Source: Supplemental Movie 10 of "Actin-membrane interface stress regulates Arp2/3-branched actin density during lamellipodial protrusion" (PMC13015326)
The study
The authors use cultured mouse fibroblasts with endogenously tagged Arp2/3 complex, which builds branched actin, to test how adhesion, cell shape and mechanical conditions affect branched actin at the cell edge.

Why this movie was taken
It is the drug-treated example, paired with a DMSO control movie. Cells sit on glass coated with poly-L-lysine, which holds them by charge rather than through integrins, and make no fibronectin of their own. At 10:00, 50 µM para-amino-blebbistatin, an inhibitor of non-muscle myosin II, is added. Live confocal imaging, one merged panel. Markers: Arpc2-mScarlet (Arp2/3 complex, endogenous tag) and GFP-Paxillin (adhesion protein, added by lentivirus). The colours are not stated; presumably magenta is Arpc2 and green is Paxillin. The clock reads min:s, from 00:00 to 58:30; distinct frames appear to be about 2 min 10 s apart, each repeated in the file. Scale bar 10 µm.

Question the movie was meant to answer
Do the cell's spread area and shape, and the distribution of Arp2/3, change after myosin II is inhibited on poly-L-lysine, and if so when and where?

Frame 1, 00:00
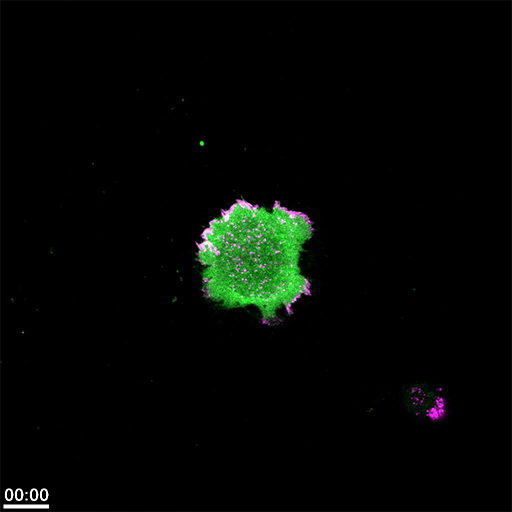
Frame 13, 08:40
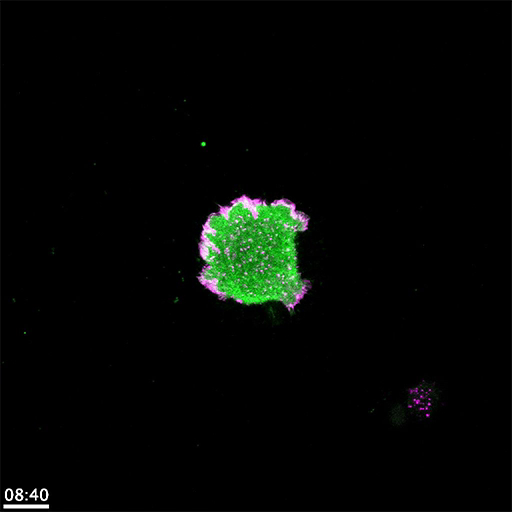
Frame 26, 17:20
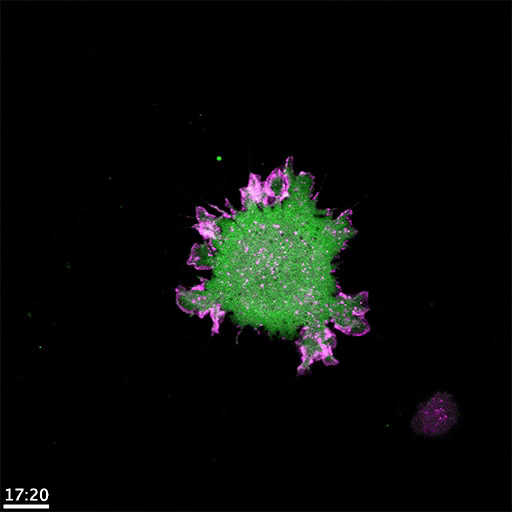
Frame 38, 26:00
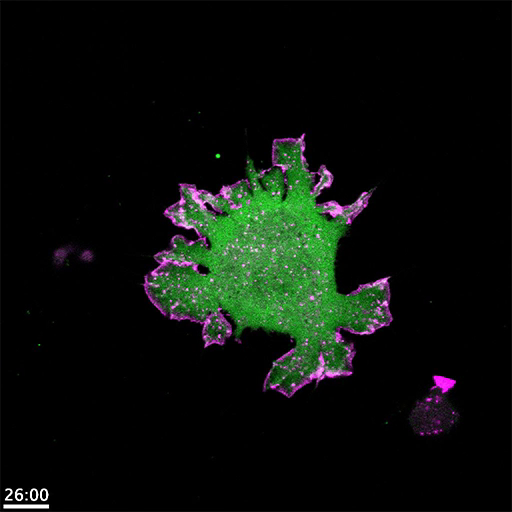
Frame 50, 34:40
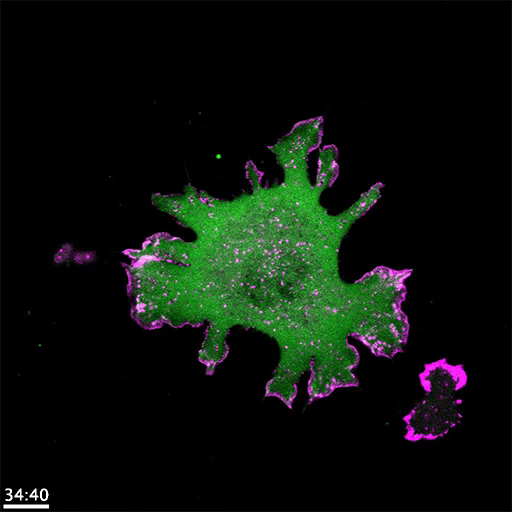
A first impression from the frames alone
Blocking myosin releases a compact cell on poly-L-lysine almost at once, first as all-round advance and then as separate lobes. Seen: the outline is compact at 08:40, has moved out on all sides by 10:50, and has separate Arpc2-capped lobes by 13:00-17:20 with no clear elongated Paxillin adhesions. Established: myosin II contracts the actin network, and integrin adhesions normally resist that pull. Inference: with charge-based attachment, contraction may be the main restraint on branched actin already assembling at the edge, so its removal needs no new adhesions. The two phases suggest fast release of cortical tension followed by local Arp2/3-driven growth. Medium addition, a focus shift or delayed spreading could contribute; this is one cell.

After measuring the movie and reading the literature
Blocking myosin lets a round cell spread fast
In one filmed cell held by a charged surface, blocking the contractile motor myosin II was followed in the next frame by widening on most sides and then by separate arms; the paper already plots this fast spreading, and shows that it does not require branched actin.

What cannot be shown comes first. There is one drug-treated cell, one frame in the proposed first phase, and no film separating passive relaxation from actin-driven growth. Contact area was not measured.

The description itself holds. On poly-L-lysine the fibroblast shrank 8% at the start and then stayed level. In the first frame after blebbistatin its area was up 24%, at 13:00 71%, and by 23:50 threefold. The whole field jumped at addition, so I registered on a bead attached to the glass: the edge had advanced 1.45 µm on average, in 88% of directions, against -0.50 to 0.20 µm per step before. Body growth came first and lobes appeared a frame later, at four settings of the measure. But the body kept growing while lobes formed, so this is flattening with lobes added more than two separate stages. Diffuse Arpc2 signal doubled in that same first frame while green did not, and the edge blurred slightly; a focus change may have enlarged the first step.

Release of contraction is the likely cause. The paper gives it, and its plots support it: 25 blebbistatin cells rise to about twofold while 14 DMSO cells do not grow, and 33 control cells rise likewise in a second experiment. This cell is a strong responder. The compact-to-lobed change is not special to the drug, since one untreated cell on the same coating goes through it over tens of minutes.

The claim that the restraint acts on branched actin is weaker. In the paper, 32 Arpc2-null cells spread after the drug too, much like controls for about twenty minutes and less later. Branched actin is therefore not required for the spreading, though it may add to it. I first argued further that lobes ignore where Arp2/3 sat beforehand. That test failed its positive control, and I withdraw it. I also withdraw the use of the null example's spikes, which were there before the drug.

Nearest outside work shows isotropic and anisotropic fast spreading of fibroblasts, including on poly-L-lysine, and that myosin inhibitors do not speed normal spreading from plating. Acute release of a stalled cell is a different situation, but it is the one the source paper reports. What remains unreported is the one-frame order in one cell. Imaging every few seconds, in several control and Arpc2-null cells and with contact area, would decide it. The finding is real, expected and essentially in the source paper.

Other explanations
1) Stage shift or focus. The shift is real (20 px) but removed by registration. Bead size is stable, glass specks remain visible and growth continues for the rest of the hour. Against my reading: doubled Arpc2 haze and wider green edge. Sole cause about 3%; contributor to the +24% first step about 30%.
2) Medium addition (1 ml to 1.5 ml). DMSO cells do not grow; the mean dips (n = 14) and the DMSO cell goes from 15,720 px at 14:06 to 10,919 px at 21:09. Caveats: the DMSO movie caption places addition between frames 1 and 2, the figure at 10 min; the displayed DMSO cell is already lobed, so it is not stage-matched. About 4%.
3) Delayed normal spreading. 1 of 1 untreated movie 7 cell goes from compact to lobed, displayed area 29,214 to 60,169 px in its first 16 frames, 30 min. The shape order is thus not drug-specific. The onset at addition and the population plots favour the drug. About 8% as main cause; it may enlarge the response of this cell, 4.4-fold at 39 min against a mean of about 2-fold.
4) Arp2/3 as a necessary engine: disfavoured by the null cells (n = 32), about 5%; as a partial contributor it stays open.

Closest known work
Nearest: PMC13015326, the source (opened): same cell, same fast spreading, same contractility explanation; it does not describe the order. PMC6310885 (passages opened): fibroblasts spread in fast isotropic or anisotropic then slow phases, also on poly-L-lysine; myosin II inhibitors did not accelerate normal spreading from plating (a result against a general rule that contraction limits spreading) but partly restored it when microtubules were altered, with incurved edges later. Differs: drug present during plating, not added to a stalled cell. PMC2797395 (passages opened): myosin II isoforms in lamellipodia extension on fibronectin; no acute addition on PLL. PMC2581916 (search opening only): phases of isotropic spreading. Cai, Biais et al. 2006 is cited by the source for this idea; I did not find or open it. Left as new: only the one-frame body-first order, in 1 cell.

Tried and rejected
1) Withdrawn: in my first draft I used the lack of relation between the Arpc2 rim before the drug and later advance (r -0.05 to -0.31) as evidence against Arp2/3-driven lobes. The positive control failed: the visibly Arpc2-capped lobes at frames 20 and 23 also gave no significant relation (r 0.07-0.35, p 0.21-0.38), and only a strong injected relation (weight 0.7) was recovered. The test says nothing either way. 2) Withdrawn: the radiating Arpc2-null example as proof that lobes form without Arp2/3; it is spiky before the drug. 3) Stage jump as the whole effect: rejected by registration. 4) Automatic adhesion count: too insensitive to show absence. 5) Areas after about 41 min include the touching neighbour and were not used. 6) The neighbour protrudes visibly only from about 22-24 min; its earlier area change is confounded by the haze and was not counted as a second cell.

